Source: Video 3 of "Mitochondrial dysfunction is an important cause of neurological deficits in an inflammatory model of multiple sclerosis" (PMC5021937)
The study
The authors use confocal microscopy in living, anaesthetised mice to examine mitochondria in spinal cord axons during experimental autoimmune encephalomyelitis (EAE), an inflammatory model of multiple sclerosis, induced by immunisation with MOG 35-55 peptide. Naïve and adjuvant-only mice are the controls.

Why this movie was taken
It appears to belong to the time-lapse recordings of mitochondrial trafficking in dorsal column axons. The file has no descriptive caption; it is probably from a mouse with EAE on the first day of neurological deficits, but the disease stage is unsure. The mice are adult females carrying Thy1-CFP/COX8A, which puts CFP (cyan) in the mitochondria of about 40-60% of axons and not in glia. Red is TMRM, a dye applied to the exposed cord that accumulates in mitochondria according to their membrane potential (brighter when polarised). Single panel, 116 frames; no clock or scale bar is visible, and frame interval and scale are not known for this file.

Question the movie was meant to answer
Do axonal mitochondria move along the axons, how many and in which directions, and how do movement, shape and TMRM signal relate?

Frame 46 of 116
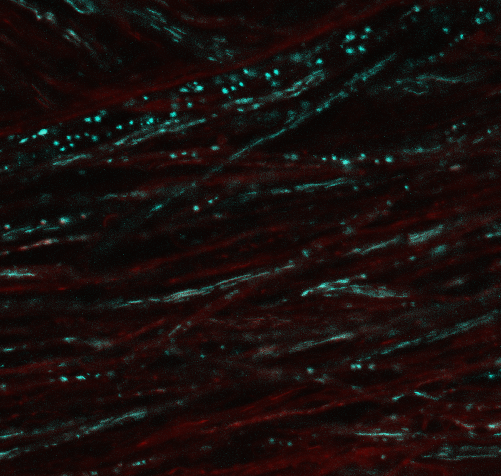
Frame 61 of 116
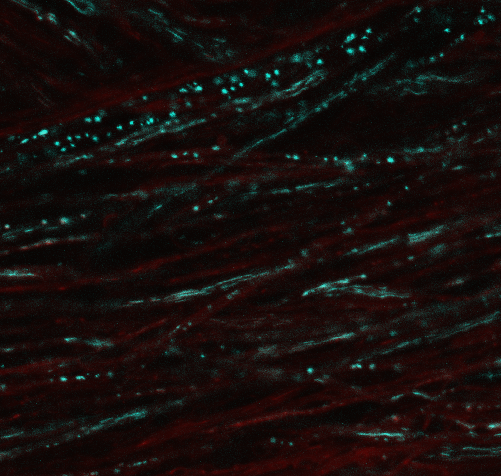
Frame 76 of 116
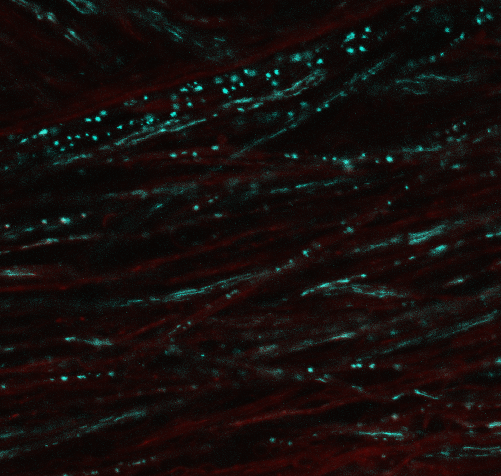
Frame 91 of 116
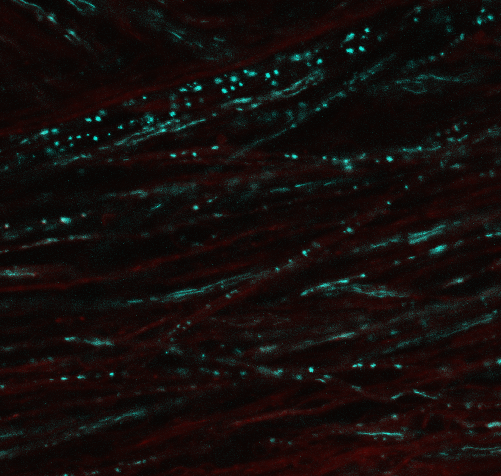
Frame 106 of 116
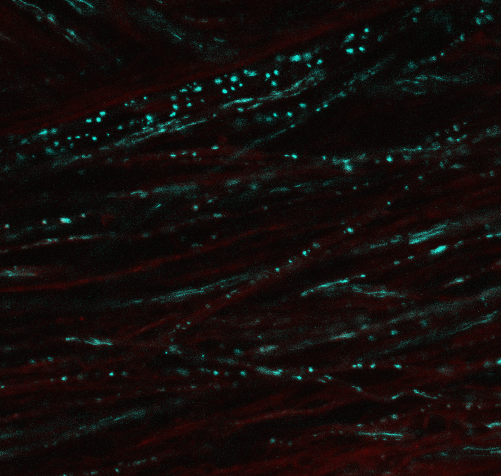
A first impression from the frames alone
A travelling mitochondrion holds TMRM while parked mitochondria in the same axon have nearly lost it. Seen: by frame 91 this axon's resting mitochondria are under a fifth of their starting TMRM with CFP far better preserved, yet a compact CFP-positive mitochondrion with TMRM passes them. Established: motors need ATP, and damaged mitochondria can be detached from motors by PINK1/Parkin acting on Miro. Inference: if the whole axon lacked dye or had a depolarised plasma membrane, the traveller should be dim too, so the loss may belong to the resident mitochondria. A rival reading matters: the traveller may have entered from outside the scanned plane and escaped the bleaching or light damage that residents accumulated. Either way, movers and residents cannot be compared simply late in a recording.

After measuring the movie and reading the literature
Moving mitochondrion stays charged among faded stationary ones
In one spinal-cord axon of a mouse probably ill with EAE, all five stationary mitochondrial segments measured lost most of a voltage-sensing dye during the recording, while at least two small mitochondria that travelled there afterwards still carried as much dye per unit of reference label as the stationary ones had at the start.

The decisive test is missing: nothing here varies the light dose, so the cause of the dimming is untested. The observation itself holds, for one axon in one movie.

All five resident segments measured in the wavy-mitochondria axon keep only 11-28% of their starting TMRM at frames 87-98, while CFP stays at 69-86% in four of five. Their TMRM/CFP ratio drops from 0.42-0.56 to 0.08-0.15. Four TMRM-bright track segments cross the same stretch from frame 79 on, with none in an inverted control. Two of these four, at frames 79-87 and 91-97, are CFP-positive above the 99th percentile of a null, with ratios 1.0 and 0.43; the other two are not proven to be axonal mitochondria. The clearest moves at 3.6 px/frame.

This excludes loss of dye or potential along the whole axon as the sole cause. It does not show that only charged mitochondria move: CFP-only tracking was uninterpretable, and one CFP spot brightened at frame 93 without TMRM.

Some residents go dark abruptly, around frames 45 to 80, but three of five segments fit a gradual decline, so bleaching and depolarisation are not cleanly separated.

I favour accumulated light exposure (about 0.55). TMRM falls in CFP-positive and CFP-negative structures alike, and a newcomer crossing from the image edge would have met only about 21 frames of light, after which residents were still near their starting ratio. Two results speak against a simple dose account. Among 92 objects with CFP kept, loss is uneven (8 below 0.2, 19 above 0.6) and graded from top to bottom of the field, not from its centre. And 0 of 33 objects in the naive movie fell below 0.3, against 18 of 118 here at matching frame numbers, with exposure unmatched. Disease or axon-specific vulnerability therefore remains a serious rival (about 0.3).

The headline is in the source paper: its text states that only TMRM-positive mitochondria moved and Supplementary Fig. 4a shows a charged mover among depolarised, immobile ones. Figures 1-5 show no TMRM time course within a recording. The same group reported charged mitochondria bypassing light-damaged residents in nerve. What remains is modest: residents that start charged lose TMRM during a trafficking recording, so late counts of 'depolarised' residents need a light control.

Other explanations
(a) EAE-driven or other intrinsic depolarisation of residents, movers being those still polarised (authors' general reading): about 0.3. For: uneven loss across the field, none in the naive movie. Against: these residents were TMRM-positive at frame 1 and lost it while imaged, along with CFP-negative structures. (b) Pure bleaching without depolarisation: about 0.12 as sole cause. For: smooth field-wide decline; 3 of 5 residents lose TMRM gradually (widths 13-17 frames). Against: sharp asynchronous losses at some points, CFP persisting. (c) Loss of dye or potential along the whole axon as sole cause: below 0.05, because of the two CFP-confirmed late movers. (d) Mover's red from an overlapping CFP-negative structure: below 0.05 for frames 79-87 and 91-97; not excluded for 103-115 and 110-114. (e) Drift or focus: rejected, CFP stays in place while TMRM goes. (a) and light can act together.

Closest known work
Nearest besides the source: PMC6160719 (same group, opened in passages): in mouse saphenous nerve, mitochondria depolarised by inflammation or deliberate 561 nm exposure stay immobile while polarised ones enter the segment and bypass them in large axons. Same: charged movers among depolarised residents, with a light-caused version. Differs: tissue, deliberate focal damage. PMC5021937 (source, opened): same static contrast in Supp. Fig. 4a; lacks the loss during recording. PMC3876979 (opened in passages): excluded animals in which CFP mitochondria lacked TMRM before or after time-lapse, as possibly damaged. PMC9146742 (abstract opening only): laser excitation of TMRM produces ROS that drives pore-opening depolarisation. Left as new: only that initially charged residents in one dorsal-column axon lost TMRM during a trafficking recording while charged movers kept appearing.

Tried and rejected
Whole-field search for late bright movers in other axons: breathing jitter gives nearly as many inverted as real peaks (1002 vs 1241), so the claim stays with one axon. Linking CFP transients to find TMRM-negative movers: 18 tracks, mostly wandering over residents, not interpretable. Raw mover ratios contaminated by underlying resident CFP. Another wavy-mitochondria axon further left: no clear mover. Using the steady brightness of the spot lingering at frames 103-115 to exclude light damage: rejected, residents are also steady for that long at the start. A uniform light dose as a full account: weakened by the spread and the top-to-bottom gradient. Bleed-through, drift, repeated frames: rejected.

